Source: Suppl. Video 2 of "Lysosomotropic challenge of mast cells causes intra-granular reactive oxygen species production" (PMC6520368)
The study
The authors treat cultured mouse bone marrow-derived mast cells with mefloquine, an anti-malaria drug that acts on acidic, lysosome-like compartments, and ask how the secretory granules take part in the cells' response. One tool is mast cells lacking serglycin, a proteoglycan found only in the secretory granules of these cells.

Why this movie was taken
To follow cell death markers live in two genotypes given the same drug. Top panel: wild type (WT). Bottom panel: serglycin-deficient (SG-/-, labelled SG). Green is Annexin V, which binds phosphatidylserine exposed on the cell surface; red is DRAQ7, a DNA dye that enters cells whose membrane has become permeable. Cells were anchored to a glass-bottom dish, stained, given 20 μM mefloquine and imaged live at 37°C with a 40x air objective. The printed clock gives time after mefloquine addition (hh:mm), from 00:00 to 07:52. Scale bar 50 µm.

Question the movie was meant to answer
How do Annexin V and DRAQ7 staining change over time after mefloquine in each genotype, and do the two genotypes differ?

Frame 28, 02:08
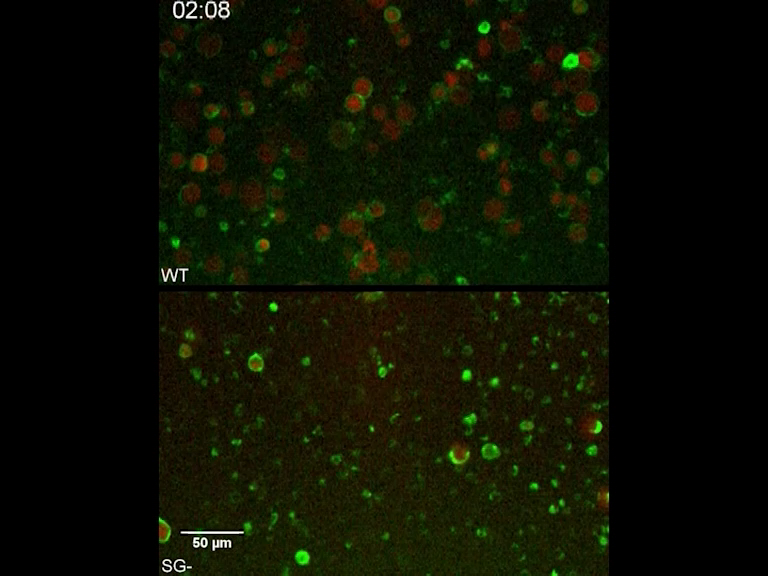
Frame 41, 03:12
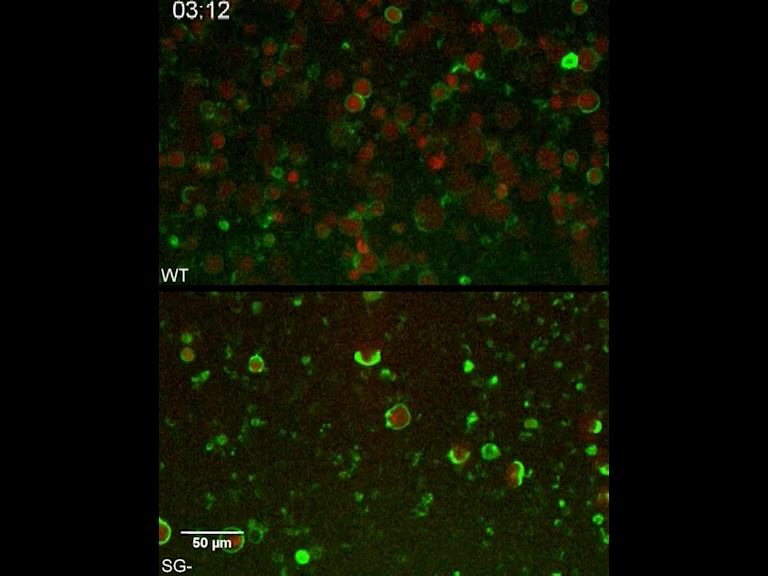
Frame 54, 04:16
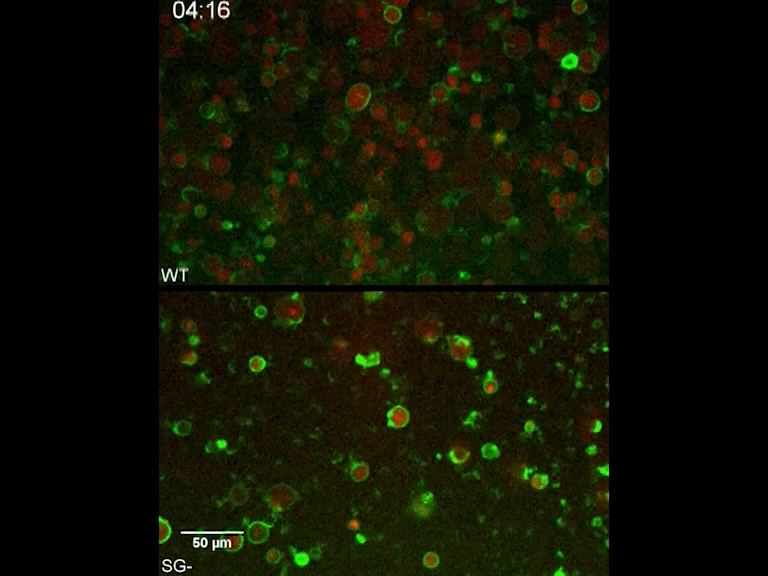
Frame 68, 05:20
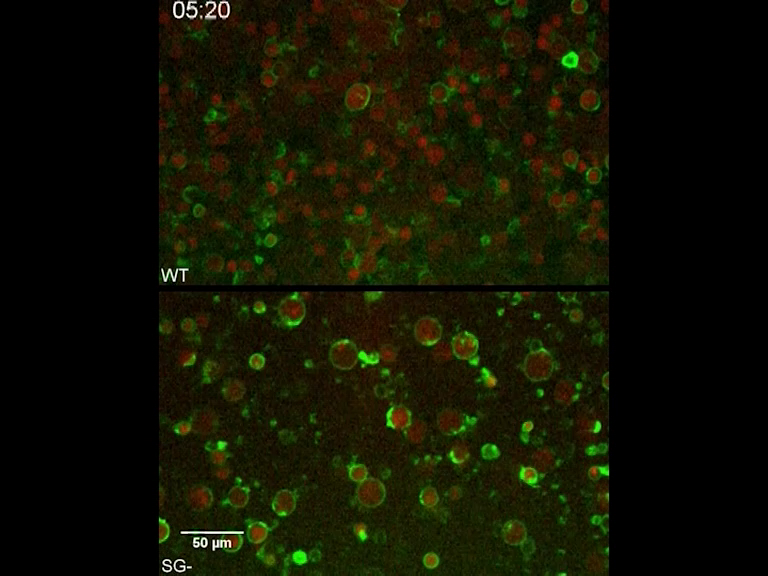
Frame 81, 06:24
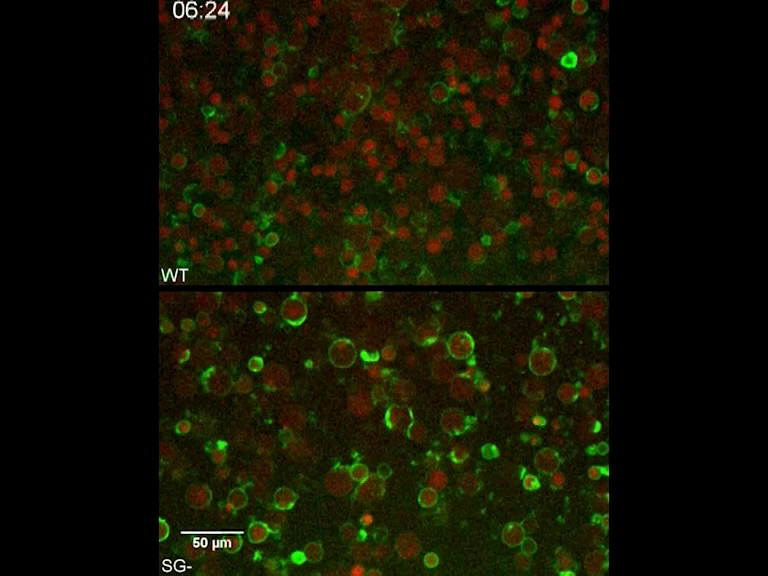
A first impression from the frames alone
Permeable wild-type corpses carry much less Annexin V than permeable mutant corpses. The frames show first-wave wild-type cells as DRAQ7 discs with thin, faint or absent Annexin V rims. Permeable mutant cells often have bright, nearly closed rims. At similar numbers of permeable cells, the earlier count gave about 12% bright rims in wild type and about 45% in the mutant. A ruptured cell should give Annexin V access to the inner leaflet in either genotype, so a simple delay in death does not explain this. Inference: proteases held by serglycin may strip, shed or fragment the wild-type membrane after granule rupture, or released polyanionic serglycin and amines may interfere with Annexin V or its calcium. Different staining, contrast scaling or focal height between panels could also produce it.

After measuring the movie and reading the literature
Early mutant corpses carry more Annexin V
Among the first 18 tracked cells to turn leaky in each panel, 16 serglycin-lacking cells but only 6 normal cells had a clear Annexin V rim 48 minutes later, whereas among cells 37-55 only 3 of 19 and 0 of 19 did, so the difference is mostly in the early cells of one film and its cause is untested.

No test of cause can be run on this film: it has no protease inhibitor, membrane dye, second lipid probe, shared dish or repeat. What follows concerns one field per genotype.

When mast cells are given mefloquine, wild-type cells admit DRAQ7 in a wave from about 80 minutes and serglycin-deficient cells hours later. The first reader saw plain red wild-type discs and mutant discs with green Annexin V rims, and proposed that serglycin-held proteases or released polyanions strip or mask the wild-type membrane.

The difference is real in mid-movie: 71 wild-type discs at 128 minutes have a median rim of 11.7, 37 mutant discs at 320 minutes have 35.0, and shifted control rings 5-8. It holds at equal time since DRAQ7 entry and at equal clock time (78 wild-type cells 6.4, 37 mutant cells 20.0), and at equal edge sharpness except in the blurriest cells. Panels differ by at most about a quarter in background, noise and starting objects.

It is not a property of all mutant corpses. Among the first 18 cells in each panel, 16 mutant and 6 wild-type exceed threshold at 48 minutes; among cells 19-36, 6 and 4; among cells 37-55, 3 of 19 and 0 of 19. The later mutant groups are still slightly higher and are too small to prove equality. An adjusted twofold genotype effect remains (CI 1.4-2.9). Rims fall with order of death in both panels, and rimless mutant discs lie beside bright ones, so serglycin is not needed for a rimless corpse.

Stripping predicts a rim that forms and is lost. Only 29 of 167 wild-type cells ever pass threshold; 12 of those lose half, against 7 of 30 mutant cells, which leans towards stripping in a minority. Masking predicts that existing Annexin-positive objects fade; 35 wild-type objects instead rise by a third to 128 minutes, though they later slip from 48 to 39 while mutant objects rise to 69. Neither mechanism is supported; neither is excluded. The premise that any DRAQ7-positive cell admits Annexin V is also weak, since the dye is far smaller than the 36 kDa protein (established knowledge).

Order and mode of death plus assay limits is my best account, about 50%, and is inference; simple probe depletion fits poorly.

Fig. 2a shows a brighter mutant cell, Fig. 2b normalises amplitude away, and flow cytometry makes mutant deaths more often double positive. The nearest paper opened is the source itself; only the per-corpse count and its fall with order are new. Two earlier Melo papers could not be opened. No other movie tests repetition.

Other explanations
1. Serglycin-held proteases strip or shed the WT membrane: untested directly. For: the first-18 gap, the adjusted twofold effect, and 12 of 29 rimmed WT cells losing half their peak against 7 of 30 mutant; Pefabloc shifts another lysosomotropic death to AnnV+/DRAQ7+. Against: 138 of 167 WT cells never pass threshold 20, so most show no rim to lose (a rim lost within 8 min would be missed); rimless mutant corpses exist. About 10%.
2. Released polyanion, amine or protease blocks Annexin V or its calcium across the WT well. For: independent object counts show fewer bright green objects in WT (23 of 104 above 60 against 68 of 131 at 128 min), and existing WT objects slip from 48 to 39 between 128 and 400 min while SG rise to 69. Against: the same 35 WT objects rise 1.33-fold by 128 min, during the death wave (96 SG objects 1.01-fold; difference p 0.08). About 7%.
3. Display gain, exposure or stain differs. Against: similar background, noise and starting objects. For: separate wells, settings not reported. About 10% as main cause.
4. Focal height. Against: matched edge sharpness. For: gap not significant in blurred cells. About 7%.
5. Genotype-specific mode of death, as the authors describe; overlaps the best explanation and could be the lasting twofold effect. Against: WT cells in this film are plainly DRAQ7-positive, unlike the flow data. About 16%.

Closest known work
Nearest opened: PMC6520368 (source): same film; reports the delay and the apoptosis/necrosis shift. Left as new: only a count of rim brightness per permeable cell and its fall with order of death, in one field per genotype.
PMC13103083 (opened, passages): trifluoperazine in mast cells; serine protease inhibition shifts Annexin+/DRAQ7- to double positive. Same protease-dependent death mode; different drug, no rim brightness or Annexin loss.
PMC8630627 (opened, passages): granule leakage and granzyme B-driven mast cell apoptosis; cites protection of serglycin-null cells. No Annexin amplitude on permeable cells.
PMC3365731 (Melo 2012, 'Serglycin proteoglycan promotes apoptotic versus necrotic cell death in mast cells') and PMC3037655 (Melo 2011): closest by title; could NOT be opened, known only from reference lists, so they may already show this.
PMC2653547 (search abstract only): membrane potential changes Annexin V binding; not mast cells.
PMC3171411 (search abstract only): perforin and phospholipid flip-flop; not the same system.

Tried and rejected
The first segmentation gave no output. The second counted green debris as red discs in SG and was not used; filled discs of radius about 3.5 um or more with limited core green replaced it. Scale-bar corner excluded; shifted rings were the negative control. The core-green filter and tracks of at least 10 points may favour clear cells in both panels, and order of death is among tracked cells only. A well-wide early rise of Annexin on mutant debris, suggested by unlinked counts, was not seen when the same objects were followed to 128 min. Searches found no paper on Annexin V stripping by mast cell granule contents; the Melo papers were not accessible.

